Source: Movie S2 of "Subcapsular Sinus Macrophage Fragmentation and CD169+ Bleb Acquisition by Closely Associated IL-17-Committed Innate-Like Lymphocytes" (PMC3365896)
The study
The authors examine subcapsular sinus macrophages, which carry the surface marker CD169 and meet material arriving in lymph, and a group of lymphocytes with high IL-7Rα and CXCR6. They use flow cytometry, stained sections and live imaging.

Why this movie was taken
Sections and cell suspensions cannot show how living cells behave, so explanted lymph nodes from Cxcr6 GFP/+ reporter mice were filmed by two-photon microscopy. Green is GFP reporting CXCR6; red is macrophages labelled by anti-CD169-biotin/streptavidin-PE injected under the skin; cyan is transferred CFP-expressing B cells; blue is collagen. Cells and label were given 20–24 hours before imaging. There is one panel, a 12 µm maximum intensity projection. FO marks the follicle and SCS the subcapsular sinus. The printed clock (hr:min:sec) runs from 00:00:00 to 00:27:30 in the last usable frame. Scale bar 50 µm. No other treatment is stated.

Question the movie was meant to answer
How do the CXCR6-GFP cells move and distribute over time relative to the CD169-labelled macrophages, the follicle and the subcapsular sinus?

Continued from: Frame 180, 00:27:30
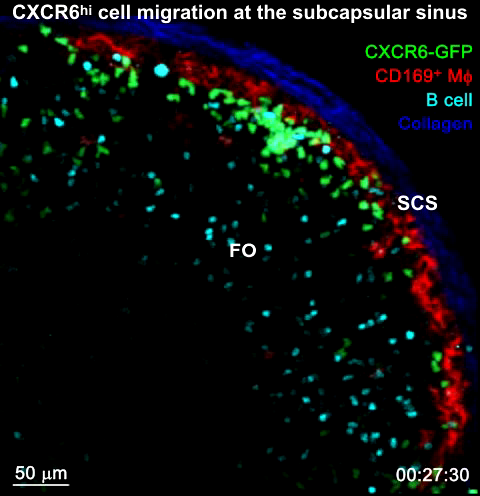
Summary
Subcapsular sinus macrophages form a nearly fixed border between lymph space and follicle, and GFP⁺ lymphocytes crawl over it and just beneath it. At 00:00 a few bright GFP⁺ cells lie in or against the CD169⁺ network, with dimmer ones in the follicle. Over the next 19 minutes, cells reshape within 30–90 seconds, some at roughly 10 µm/min, and move between network and outer follicle. They gather and disperse at shifting sites along about 70 µm of border: grouped by 07:30, spread along the network at 09:30, packed about 45 µm away at 13:00, and around border B cells at 17:30. From about 17:30 GFP⁺ cells increase over much of the field, and from 20:00 a large gathering persists around a projecting macrophage patch, about 60 by 45 µm with its arms at 24:00, while its margin keeps exchanging cells. Most macrophage and B cell encounters are brief, but one GFP⁺ cell stays in one spot of the network from 24:00 to 29:00. A local attractant, mutual adhesion or macrophage cues could drive the gathering; the movie does not separate them.

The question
The movie answers this partly. Motile GFP⁺ lymphocytes concentrate along nearly stationary macrophages: about 70% of GFP⁺ area lies within 20 µm of the CD169⁺ layer throughout, against about 35% for B cells, and few GFP⁺ cells lie deep in the follicle where B cells are visible. What changes is their number and clustering, and it is uneven: the border farther along the capsule stays sparse. Overlap with CD169 usually comes and goes (09:30, 17:30, 24:00), which supports crawling over or between macrophages; some cells keep it for minutes (20:00–23:30, 24:00–29:00), which suggests retention. The 12 µm projection cannot prove contact, and 30-second steps leave many identities uncertain. No GFP⁺ cell clearly enters the sinus, but its lumen is unlabelled and the movie cannot exclude entry. In later imaging of such nodes, only about 3% of cells crossed in each direction in 30 minutes (PMC5017864), so few crossings would be expected here.

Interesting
1. GFP⁺ area nearly triples by 22:00 without a matching rise in B cells. The rise is strongest at the cluster but also occurs along much of the upper border, and not farther along the capsule. A companion field from the same experiment gains GFP⁺ cells without forming such a mass. This may be swarm-like recruitment, perhaps to macrophage or laser damage. I am confident of the dense cluster, less of recruitment, because depth drift could bring cells into view. Track cells in full 3D stacks, lower laser power, and block candidate chemoattractant receptors.

2. CD169 label weakens beside the cluster, but this begins before the cluster forms, is at least as strong along the border away from it, and is matched by brightening at the far end of the layer. Slow tilt or depth drift, with bleaching, therefore explains it better than macrophage disruption by these lymphocytes. Confirm with a genetic macrophage reporter and a death dye, measured by depth.

3. Some border B cells stay almost still while GFP⁺ neighbours come and go. One bright cell moves less than about 10 µm from 12:00 to 29:30, and the large one stays put all movie. They may be held by macrophage-displayed antigen or be dying; the large one, about 14 µm across, may be a clump. I am fairly sure of the slowness only. Compare antigen-specific with control B cells, adding calcium and viability reporters.

